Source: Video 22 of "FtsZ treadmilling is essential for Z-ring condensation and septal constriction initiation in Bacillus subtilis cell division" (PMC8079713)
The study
The authors film division proteins in live, rod-shaped B. subtilis and ask what treadmilling of the cytoskeletal protein FtsZ does at each stage of division. PC190723 (PC19) is an FtsZ inhibitor used to stop treadmilling.

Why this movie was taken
It belongs to the measurements of septal constriction in slow growth conditions (poor medium, 30 °C), made alongside fast growth conditions. From the text, the strain should be ME7, with the septal cell-wall transpeptidase PBP2B fused to mNeonGreen and expressed from its native locus; brighter grey means more PBP2B, and its mid-cell ring is used as the septal marker. No detailed caption was available, so strain and medium are inferred from the text and file number. Cells lie horizontally, probably in a microfluidic chamber with continuous flow. Single panel; the clock reads hours:minutes, -00:52 to 01:27, about 1 min per frame. Negative times precede treatment; "+PC19" marks treated frames. Scale bar 5 µm.

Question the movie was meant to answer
In slowly growing cells, does adding PC19 change how septa constrict, and if so how?

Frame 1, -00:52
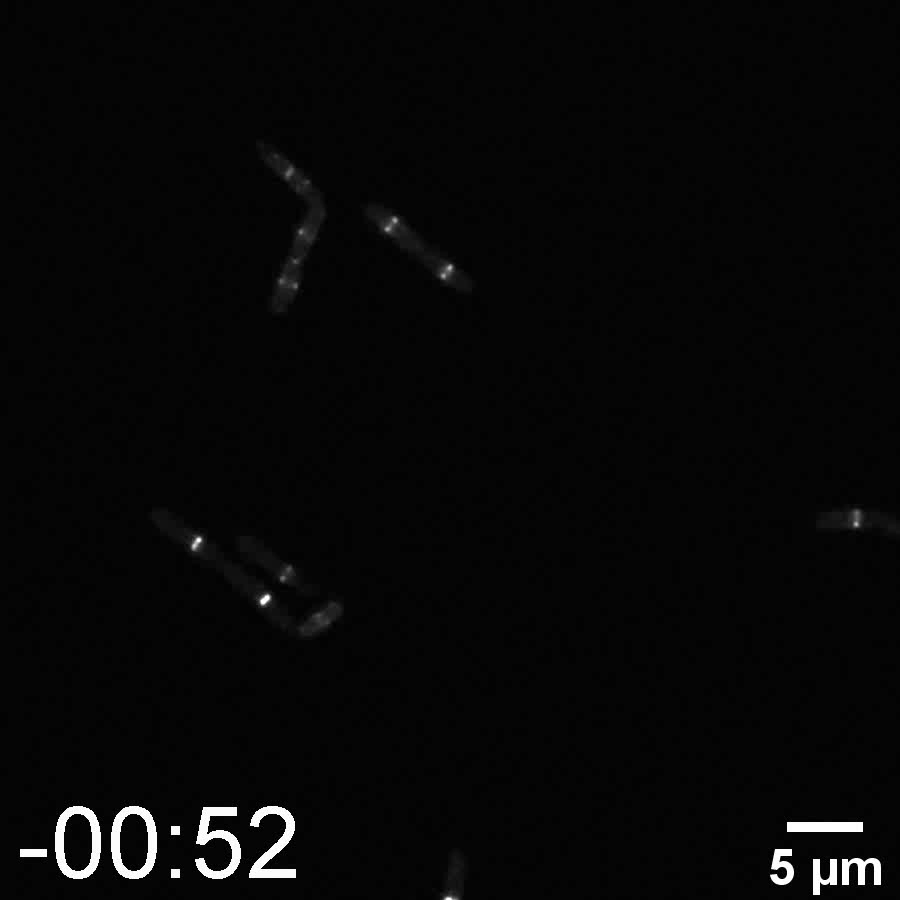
Each *B. subtilis* rod divides by building a cross-wall inward at mid-cell. FtsZ filaments treadmill around the inside of the membrane, adding subunits at one end and losing them at the other, and gather into a condensed Z-ring. This ring recruits the division machinery, including PBP2B, the transpeptidase that crosslinks new septal peptidoglycan. The mNeonGreen signal, presumably on PBP2B, therefore reports where division enzymes have assembled, and the narrowing of its ring follows the closing septum. PC19 will later freeze FtsZ, testing whether septa at different stages still need treadmilling in slow growth.

Untreated cells, 52 min before the drug, are at mixed division stages, as expected of an unsynchronised population. In one chain PBP2B is concentrated in two intense, compact bands, the more compact of which is probably a septum well into constriction. A neighbouring chain carries paired spots at opposite cell edges, the side view of a ring still near full width. The bent chain has several weaker bands and spots, probably young or still assembling sites. Another cell shows only diffuse signal without a clear ring, consistent with PBP2B spread through the membrane before recruitment. A single frame cannot show constriction rate, so these stages remain provisional.

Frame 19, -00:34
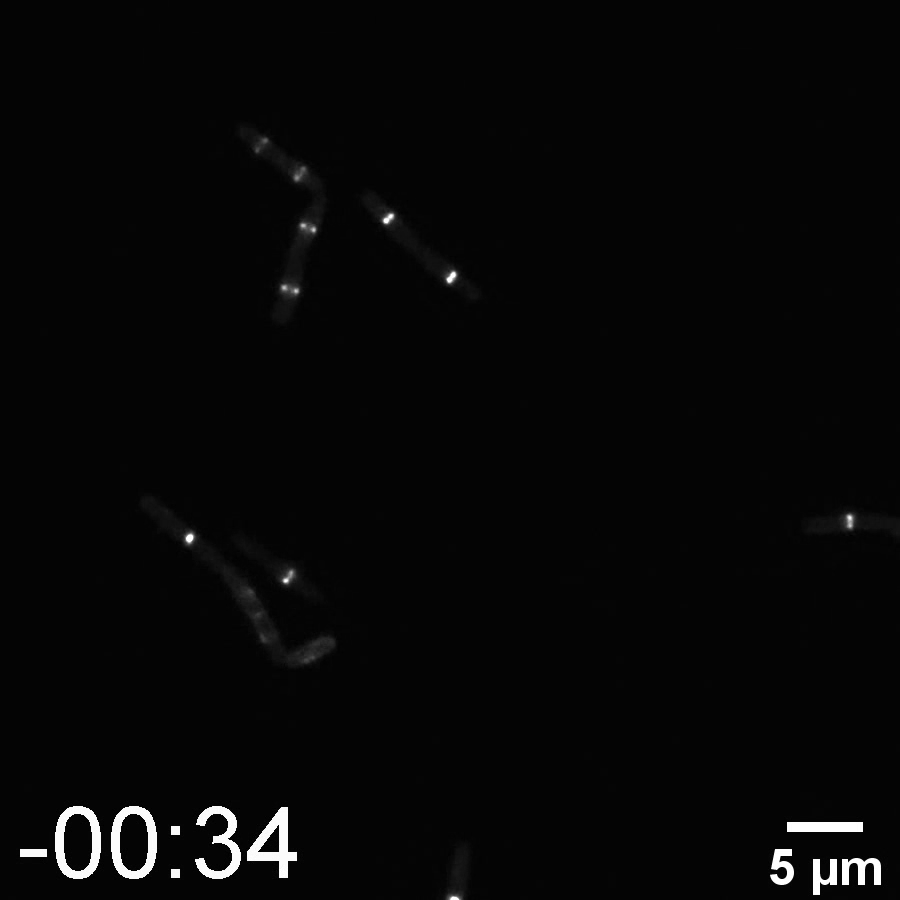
Without drug, the division cycle runs through in these cells, giving the baseline for PC19. In the lower chain, the most compact PBP2B band closes to a dot by about -00:43, stays intense to -00:40, then fades sharply and is gone by -00:34. This confirms it was a late septum; the cross-wall has probably closed and the division machinery dispersed. As the dot fades, weaker PBP2B signal rises in the cell stretches on either side, suggesting that enzyme is released back into the daughters' membranes. Bleaching or defocus is unlikely, since the chain's other septum stays bright while shrinking from a band to a dot.

The neighbouring two-ring chain gains PBP2B as its paired spots draw together, so those rings are now constricting. In the bent chain, scattered weak signal has sharpened into four paired-spot rings, supporting their reading as young sites and probably reflecting recruitment by condensing Z-rings. The diffuse cell still lacks a clear ring.

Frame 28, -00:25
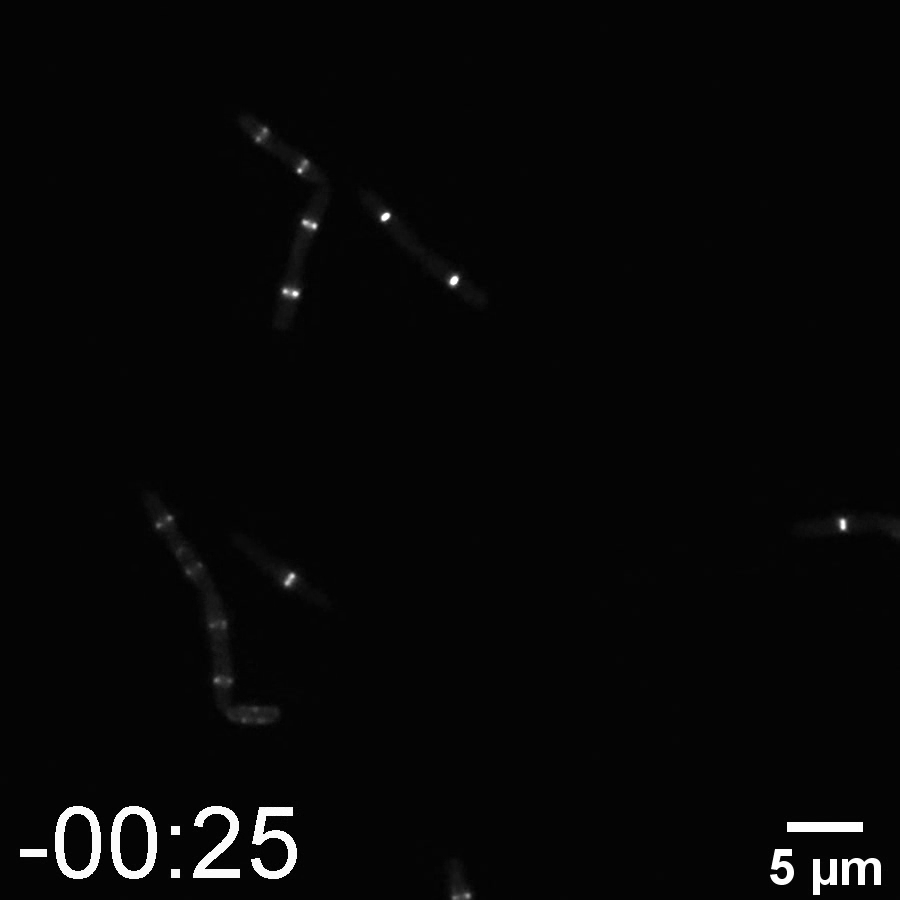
PBP2B moves from finished septa to the next division sites without a long pause. In the lower chain, the remaining late septum stays an intense dot until about -00:30, dims at -00:28 and is gone by -00:26. As it fades, signal rises in both daughters, and within two to three minutes each carries a faint paired-spot ring. The two compartments from the earlier closure follow the same sequence, their hazy signal sharpening into distinct rings. This supports the earlier idea that enzyme is released into the daughters' membranes and adds that it is probably recaptured there, perhaps by Z-rings already in place. New synthesis could also contribute.

Established septa keep closing: in the two-ring chain and the cell at the right edge, paired spots merge into compact bands. In the bent chain, the two lower rings gain PBP2B and begin to narrow. The diffuse end cell becomes patchier but still has no clear ring.

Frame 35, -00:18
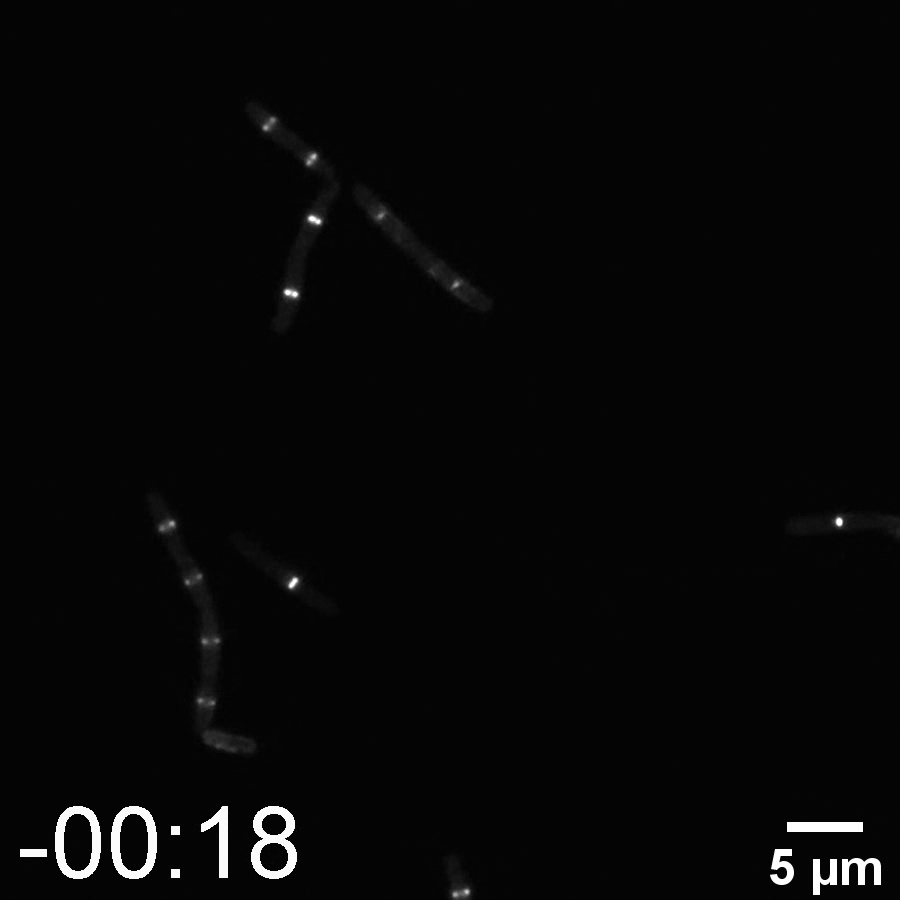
Two sister septa finish division almost together. In the two-ring chain, PBP2B stays packed in two intense dots until about -00:20. It dims slightly at -00:19 and has largely left both sites by -00:18, leaving faint remnants while signal rises along the cell bodies. This is the third closure sequence with this pattern, supporting release of enzyme into the daughters' membranes once the cross-wall has probably sealed. The near-synchrony fits two sister cells that started their septa at similar times.

Loading at younger sites is slower. In the lower chain, the faint rings sharpen into clearer paired spots, still close to full cell width, while the cells elongate and move their rings apart. Older septa keep closing: the two lower rings of the bent chain brighten and narrow, the single-septum cell draws its spots into a short bar, and the right-edge cell reaches a dot.

The diffuse end cell's patches come and go, so its earlier patchiness was not progress toward a ring.

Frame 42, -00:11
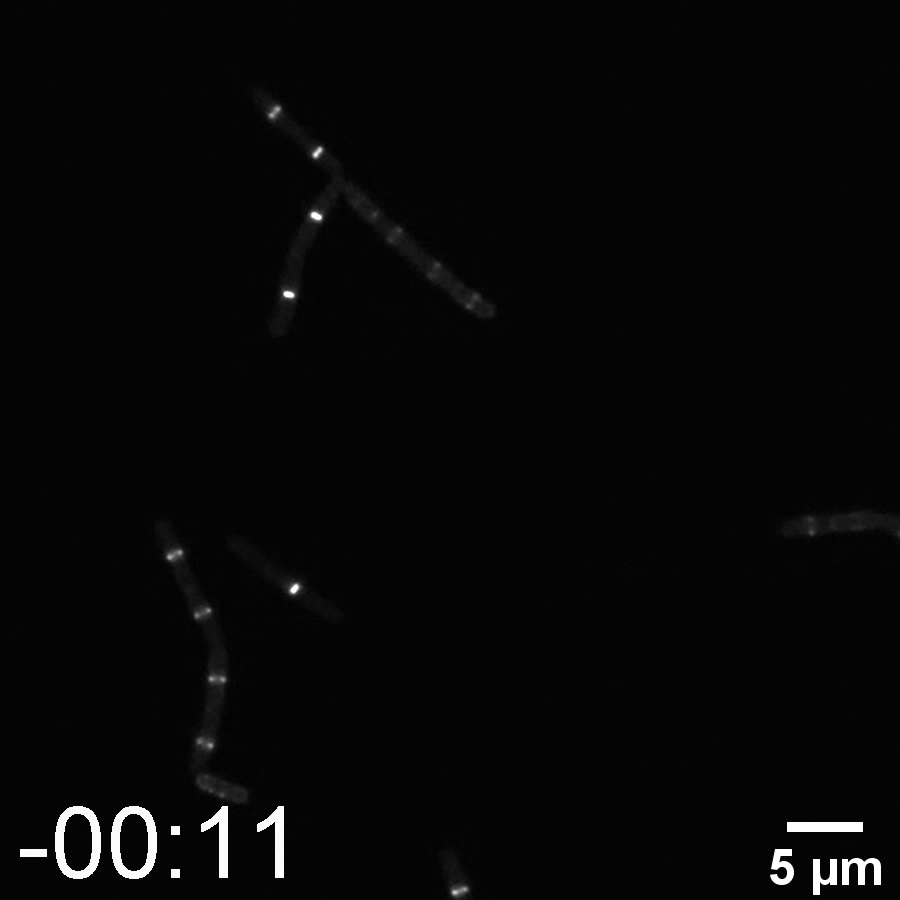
PBP2B leaves a fourth finished septum, and the daughters gather it near their own midpoints. In the right-edge cell the dot stays intense to -00:16, has faded by -00:14 and is essentially gone by -00:13, while the cell body brightens. A faint new band stands midway between that septum and the free pole, a little under 2 µm from the old site. In the two-ring chain, the last septal remnants disperse by about -00:16, and the hazy signal is already gathering into bands near the middles of the two inner daughters. By -00:14 to -00:11 these resolve into faint paired spots, with another pair near the free pole. Capture therefore takes two to four minutes here too, and the positions fit enzyme captured at mid-cell, probably by Z-rings, which are not labelled here.

In the bent chain, the two lower septa become compact bars and a third ring condenses into a band. The lower chain's end ring also brightens and draws inward, while its other rings remain wider. The diffuse end cell still lacks a stable ring.

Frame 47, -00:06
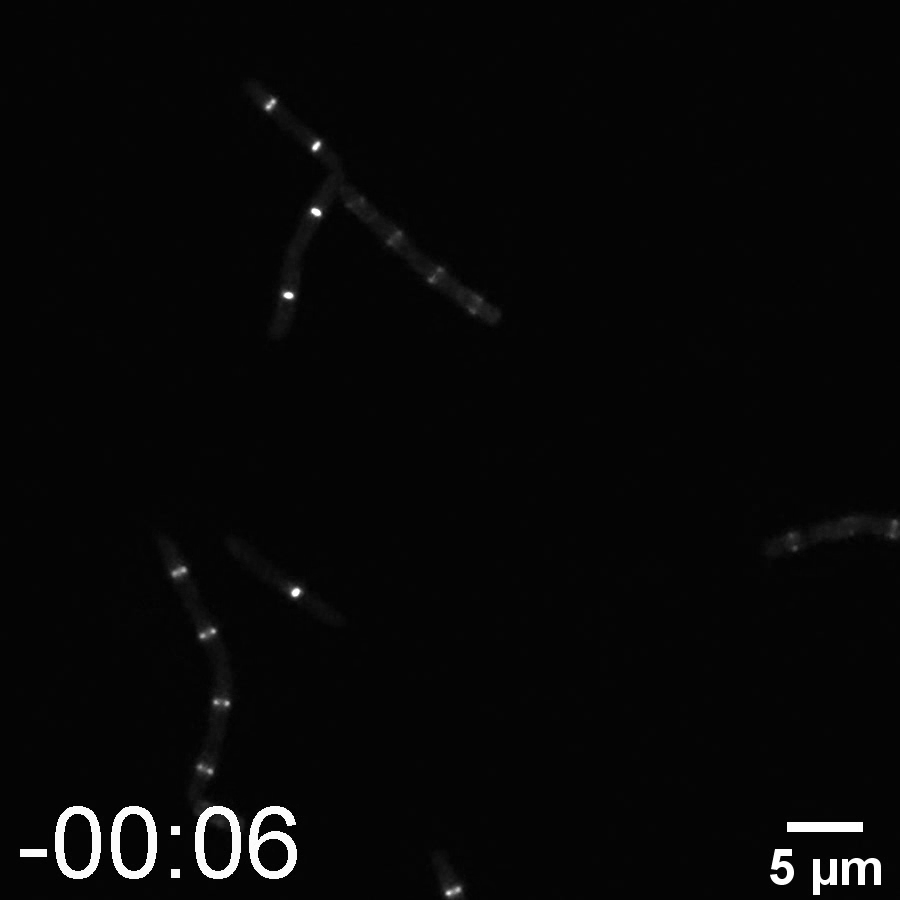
Septa at several stages keep progressing without drug, but none releases its PBP2B in this interval. In the bent chain, the two lower septa shrink from short bars to intense dots, and the neighbouring single-septum cell rounds to a dot as well, so all three are probably near closure. The third bent-chain ring tightens further, while the fourth, at the free end, still shows two spots.

Newly divided daughters are still loading enzyme. In the two-ring chain, faint bands sharpen into paired spots near full cell width, and the right-edge cell's new band does the same, which supports capture at mid-cell rather than random clustering. The lower chain's four rings brighten, and their spots draw slightly closer, suggesting early constriction. Its ring-to-ring distances lengthen by roughly 4% in 5 min, fitting slow growth.

PC19 should therefore soon meet young, constricting and nearly closed septa together, allowing their dependence on treadmilling to be compared. The diffuse end cell is now hidden behind the clock.

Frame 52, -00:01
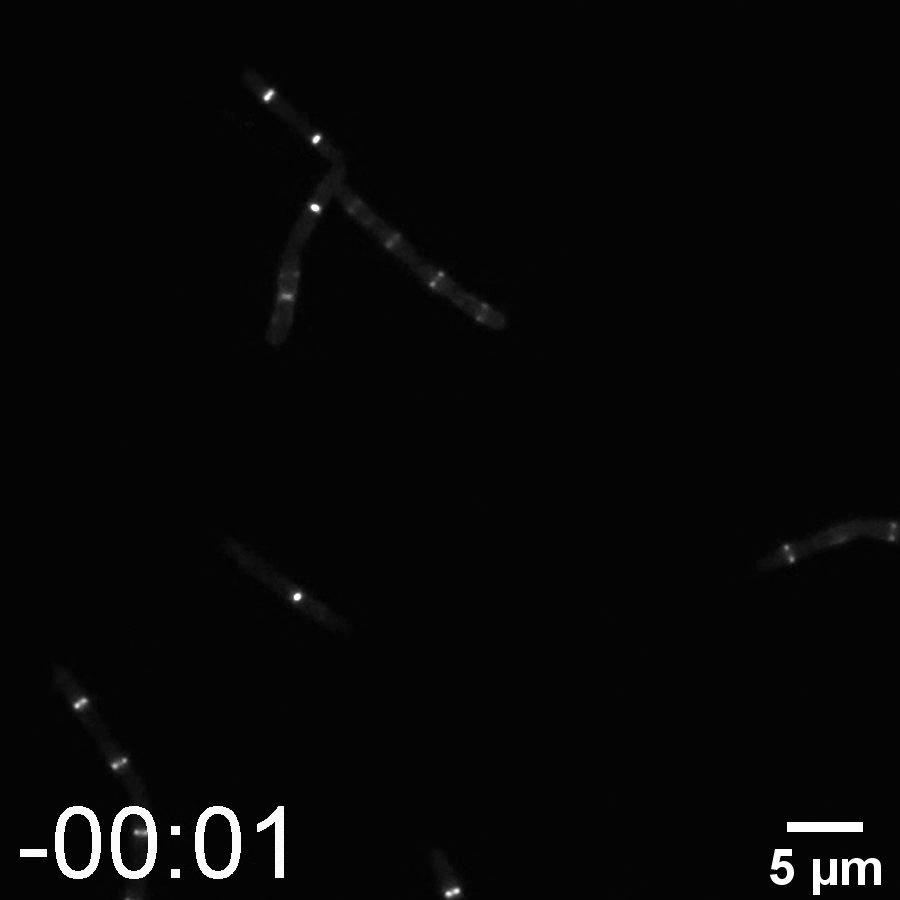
A septum in the bent chain finishes just before treatment and releases its PBP2B, probably because the cross-wall has sealed and the division machinery is coming apart. Its outermost lower dot stays intense until about -00:03, dims at -00:02 and is a faint remnant by -00:01, while signal rises in the cell bodies on both sides. The other lower septum still holds an intense dot, as does the single-septum cell, so septa that looked equally compact need not release together. Release probably awaits a final step that dot size cannot show.

The bent chain's free-end ring draws its two spots into a short, bright bar. The right-edge cell's young ring gains PBP2B but stays near full width, consistent with loading before constriction. The lower chain slides lengthwise, too far and too fast for growth, yet its rings hold their places along the cells.

These are effectively the last untreated stages: PC19 will meet young rings, closing bars and nearly closed dots.

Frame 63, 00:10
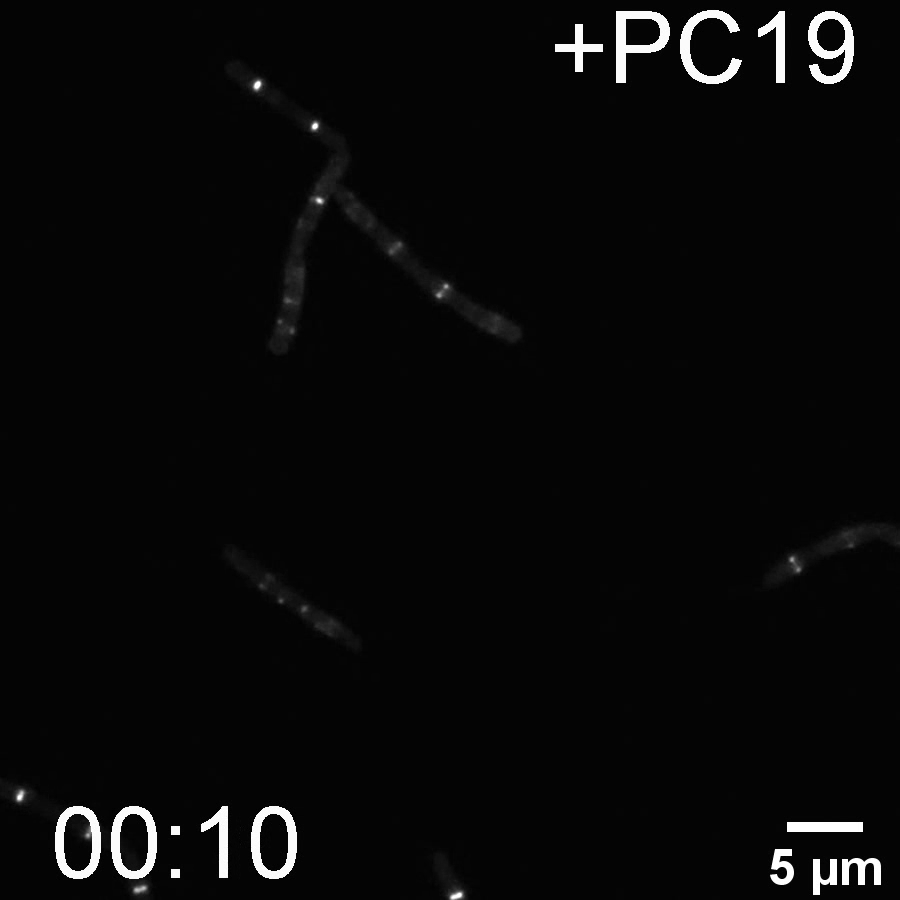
PC19 divides the septa by stage: those already constricting keep closing, while PBP2B leaving finished septa is no longer gathered efficiently into new rings. The single-septum cell's dot dims by 00:03 and has broken into weak spots by 00:10. The bent chain's remaining lower dot holds until about 00:08, then begins to fade. Both were nearly closed before treatment, so these probably completed division, although drug-induced disassembly of the last ring cannot be excluded.

Active septa persist: the bent chain's free-end bar tightens to a dot, and the lower chain's end ring draws its paired spots into a compact band as the chain pivots.

Young sites vary. The two-ring chain's outermost faint ring dissolves into haze, whereas its brightest ring and the right-edge cell's ring survive near full width. Untreated daughters often formed sharp rings within minutes. Here the daughters of the bent chain's released lower septum gather only weak, tilted pairs of spots on either side of the old site. Some PBP2B is still placed near the new division sites, but probably on FtsZ filaments that cannot condense into a tight Z-ring without treadmilling. Whether closure has slowed is not yet clear.

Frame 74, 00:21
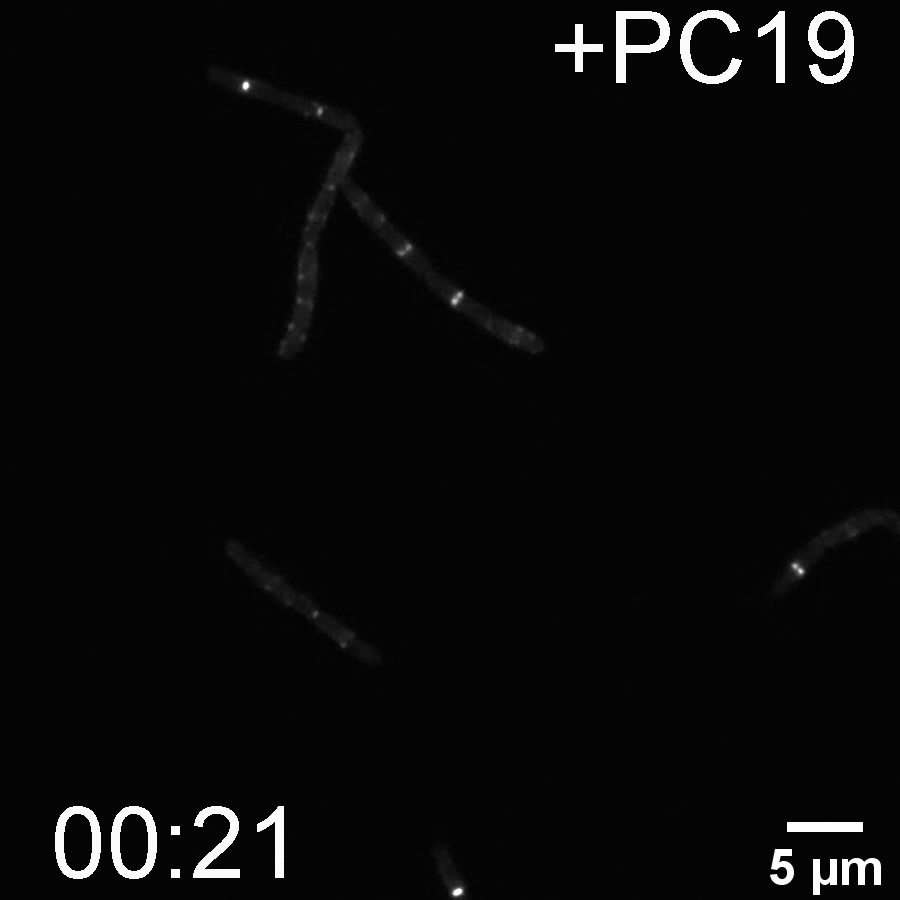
PC19-treated cells keep completing septa already under way, but PBP2B now leaves the finished septa slowly. In the bent chain, the inner dot of the upper arm weakens gradually from about 00:09 and is a faint remnant by 00:21. The lower arm's dot takes a similar time. The main fall lasts roughly 7-10 min at these two septa, against 1-2 min at untreated septa. The free-end dot stays intense, again showing that release timing varies among compact septa.

Released enzyme does not build proper replacement rings. In the lower arm, weak PBP2B spots stay in loose pairs on either side of the old septa without tightening or brightening, as expected of filaments that are held in place but not condensed. The longer half of the former single-septum cell carries only spots, while the shorter half gathers one faint band near its middle. Recruitment therefore persists weakly, while condensation largely fails.

Two surviving rings brighten and draw their spots together, one in the two-ring chain and one in the right-edge cell. Near-full-width rings can therefore advance under PC19, perhaps because they had already begun constricting. The two-ring chain's ring spacing grows about 10%, so elongation continues. The lower chain leaves the field after 00:15, so its septa cannot be followed.

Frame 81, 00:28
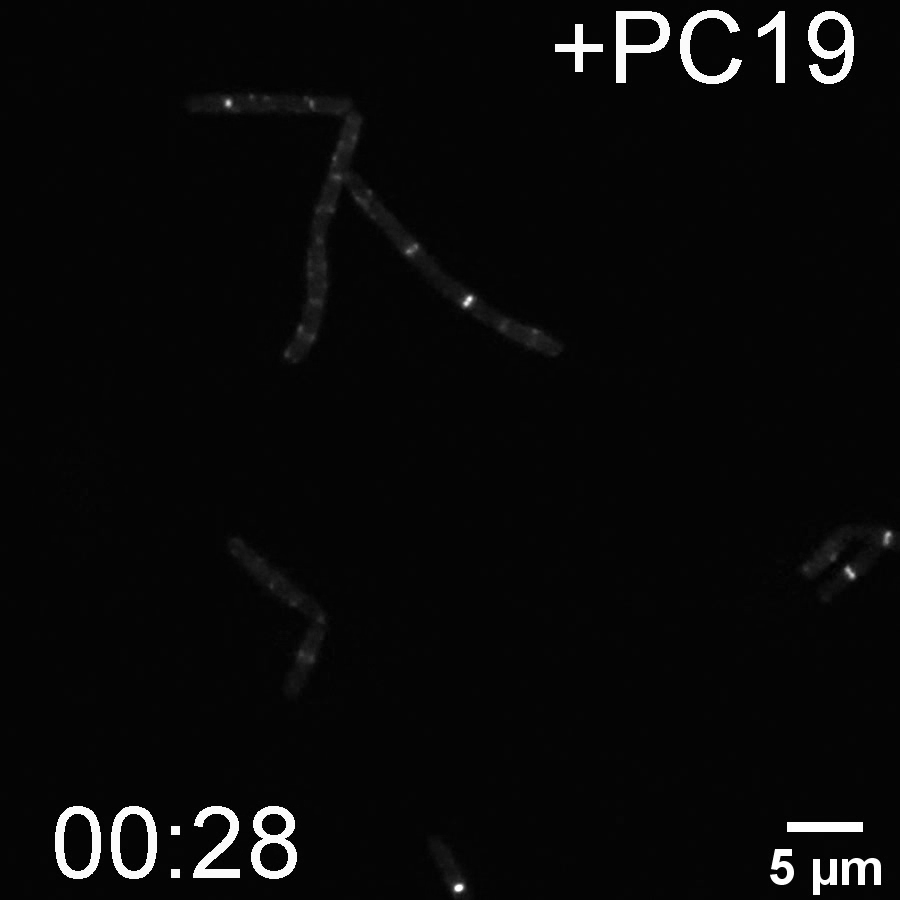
Septa that had closed under PC19 now behave as real joints between cells. The former single-septum cell straightens until 00:24, begins to kink at its old septal site by 00:26 and is sharply bent there by 00:27. An undivided rod would resist such a sharp fold, so the cross-wall probably sealed, leaving sister cells held by a little shared wall, with flow likely supplying the push. This weakens the earlier alternative that PC19 merely dissolved the last ring. The right-edge chain also folds back on itself by 00:28, at the PBP2B-depleted joint left by its septum that finished before the drug.

Constriction continues without treadmilling. In the two-ring chain, the outer ring's spots merge into an intense bar about 0.5 µm across, the inner ring remains a wider pair of spots, and their spacing grows by roughly 7%. The right-edge ring narrows to a short bar. The bent chain's free-end dot dims and shrinks, suggesting that it is starting to release PBP2B.

New assembly remains poor. The lower arm keeps its loose pairs of spots, and the shorter daughter of the hinged cell keeps its faint band near its middle, so some PBP2B is recruited but without strong condensation.

